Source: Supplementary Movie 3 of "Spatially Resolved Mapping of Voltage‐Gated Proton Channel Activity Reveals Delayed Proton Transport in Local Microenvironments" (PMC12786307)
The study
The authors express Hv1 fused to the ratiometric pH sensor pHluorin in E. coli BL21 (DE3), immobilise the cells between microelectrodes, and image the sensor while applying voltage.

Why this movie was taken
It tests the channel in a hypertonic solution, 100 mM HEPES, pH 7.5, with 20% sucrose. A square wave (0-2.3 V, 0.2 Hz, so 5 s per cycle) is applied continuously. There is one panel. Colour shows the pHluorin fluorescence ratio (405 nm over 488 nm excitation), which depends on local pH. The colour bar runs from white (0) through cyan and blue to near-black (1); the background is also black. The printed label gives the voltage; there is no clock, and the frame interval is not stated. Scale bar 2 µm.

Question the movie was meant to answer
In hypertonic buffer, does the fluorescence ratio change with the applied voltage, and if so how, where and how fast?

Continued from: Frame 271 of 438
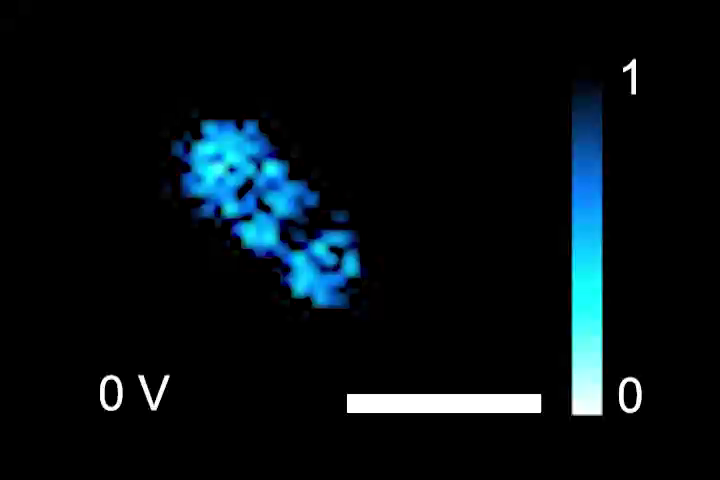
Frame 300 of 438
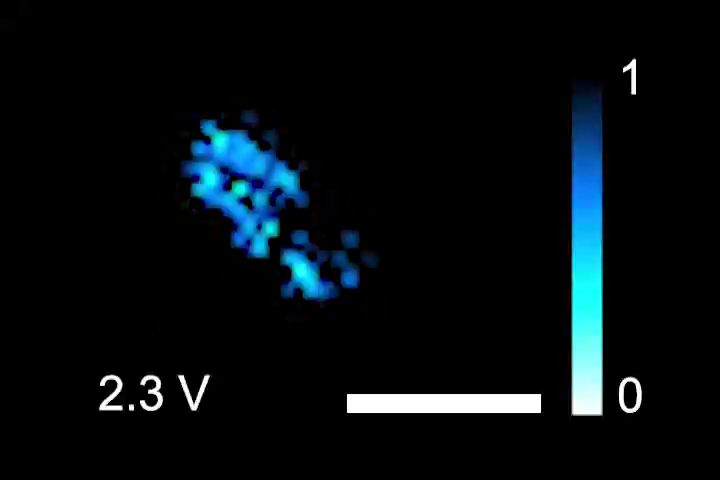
The cell's return toward acid levels off late in the 0 V phase, and the third pulse then begins. The wider half stays mostly near 0.5-0.7 with no clear trend, while the narrower half thins and refills. This is less acidic than the 0.3-0.6 reached before the second pulse, so leak and metabolism may not have restored all the protons lost, although bleaching or lingering electrode products could leave the same offset.

Just after the field returns, both halves still look much as they did at 0 V. By about seven to nine frames later (roughly 0.3 s), gaps open, most in the narrower half, and surviving signal reads about 0.6-0.75, the direction expected of proton efflux through opening Hv1. The delay resembles that in the second pulse, but the rise so far rests on a few frames. In patch-clamp work Hv1 opens only when the electrochemical gradient drives protons outward [PMC7718894], so a less acidic interior should make it harder to open and weaken the drive. A faster or larger rise this time would not follow simply from efflux, and electrode alkali would need considering.

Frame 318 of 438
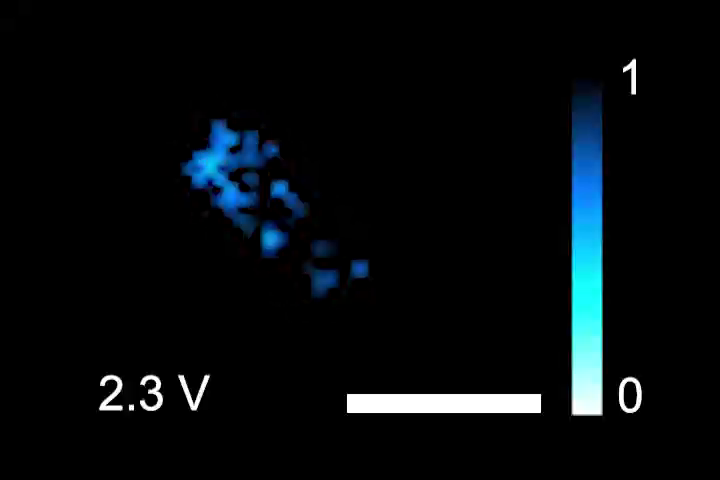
The cell is becoming less acidic around the sensor for a third time under the field, in both halves and again gradually. The early rise pauses for about ten frames, with a patch near mid-cell dropping to about 0.3-0.4, and then resumes as the low readings thin out. By the end most surviving signal reads about 0.7-0.85 and gaps cut through both halves, leaving about 40% of the cell readable. The last step rests on one frame, though the loss of low patches began before it.

Three pulses with the same direction make voltage dependence harder to dismiss. Proton efflux through depolarised Hv1 would fit, slowed by cytoplasmic buffers that sucrose-driven water loss may have concentrated. The cell reads clearly higher than at a similar delay in the second pulse, when about 80% was still readable. It also started higher and has climbed at about the same pace, so a higher starting point accounts for most of the difference and does not specifically favour electrode-made alkali. That alkali, however, would repeat with every pulse too.

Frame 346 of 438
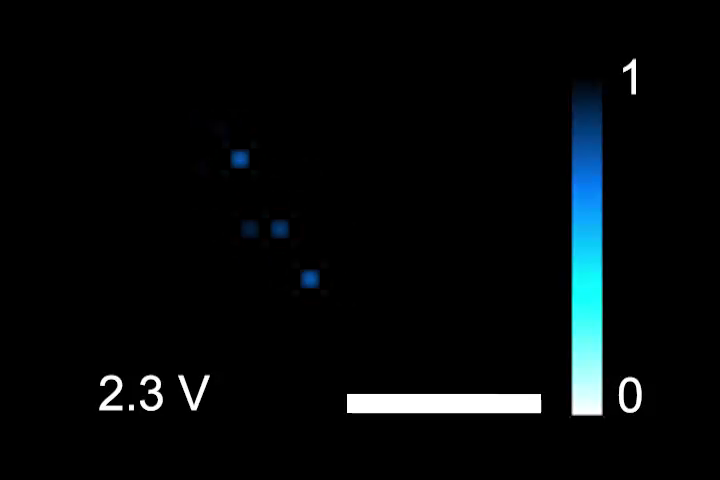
The third pulse drives the sensor's surroundings further toward alkaline in both halves of the cell until almost nothing readable is left, repeating the second pulse. The rod thins steadily, with reversals and scattered lower readings, over these 28 frames (about 1 s), and at the end four spots remain at about 0.8-0.85. Survivors rise only modestly because ratios near 1 are hidden, so the loss is best read as a gradual rise reaching the display ceiling, with sensor signal falling below threshold probably contributing.

The cell empties earlier than before: under a fifth is readable about 43 frames after the field returned, against 59 in the second pulse. Yet the lead of some 16-18 frames (0.6 s) is already present when half is readable and hardly changes afterwards. The fall is therefore about as fast as before, from a less acidic start, and nothing here requires faster proton efflux. Incompletely refilled buffers, a lingering electrode product, bleaching or progressive field damage could each have raised that starting point. Recovery at 0 V is the next test.

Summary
Hv1 is a voltage-sensing proton channel: in other preparations, depolarisation moves S4 outward and opens a proton path, with gating also set by the pH gradient. Both Hv1 termini normally face the cytoplasm, so the fused pHluorin probably reports pH there. A higher ratio means less acid; in *E. coli* the similar 410/470 ratio rises with pH [PMC4694651]. Sucrose should draw water out of the cell, but no plasmolysis was resolved. Voltage phases last 72-73 frames, so with 2.5 s each a frame is about 35 ms. In the first pulse (frames 1-72) the wider half rose from about 0.2 to above 0.7, and at 0 V it turned back within about 0.3 s, reaching 0.3-0.6 by frame 145. The second pulse (146-217) raised the ratio again until under 5% of the cell was readable; at 0 V about 85% returned, at 0.5-0.7. The third pulse (291-362) removed all readable signal. At 0 V it reappeared from about frame 368 and covered some 60% of the cell by frame 436. The last two frames are blank with no voltage change, so they probably mark the end of the recording. Proton efflux, then acid return through leak and metabolism, would explain the cycles; so would electrode-made alkali.

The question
Largely answered for the ratio, not for its cause. The ratio changes with voltage: it rises in all three 2.3 V phases and falls in all three 0 V phases. The change involves the whole cell, although the narrower half reads higher, thins more and refills later. It is slow. In the second and third pulses the rise starts about 0.3 s after the switch and continues at a fairly steady pace. Reversal starts within about 0.3 s and then takes 1-2 s or more. The emptying late in each later pulse is mostly a steady rise meeting the display ceiling, not a separate surge. In Movie 1, without sucrose, three cells lose signal at 2.3 V and partly regain it at 0 V, so this direction does not need hypertonicity. Different display limits prevent comparing sizes, and with no channel-free control Hv1 is not established as the cause.

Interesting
Recovery became slower and less complete with each cycle: about 97%, 85% and 60-65% of the cell was readable at the end of the three rests, at rising ratios. Lasting proton loss, residual electrode alkali or bleaching could do this. In Movie 2, continuous 488 nm light halves Hv1-pHluorin signal in about 140 frames (7 s if its 50 ms exposures run back to back). I am sure of the trend, not its cause. Longer rests and a no-voltage recording would separate these.

The third pulse emptied the cell about 0.6 s earlier than the second, but at a similar rate, so the higher starting ratio is probably enough to explain it. Inhibited or non-conducting Hv1, and free pHluorin, would test the channel's role; a dye outside the cell would show electrode pH.

The cell kept a fixed pattern through every phase, with a lower-ratio patch near mid-cell and a higher-ratio flank in the narrower half. Protons should even out quickly across a cell, and Movie 2 shows Hv1-pHluorin itself distributed unevenly, so uneven sensor abundance is likelier than pH domains. I am fairly sure it recurs, but not why. Raw 405 and 488 images and a membrane dye would help.

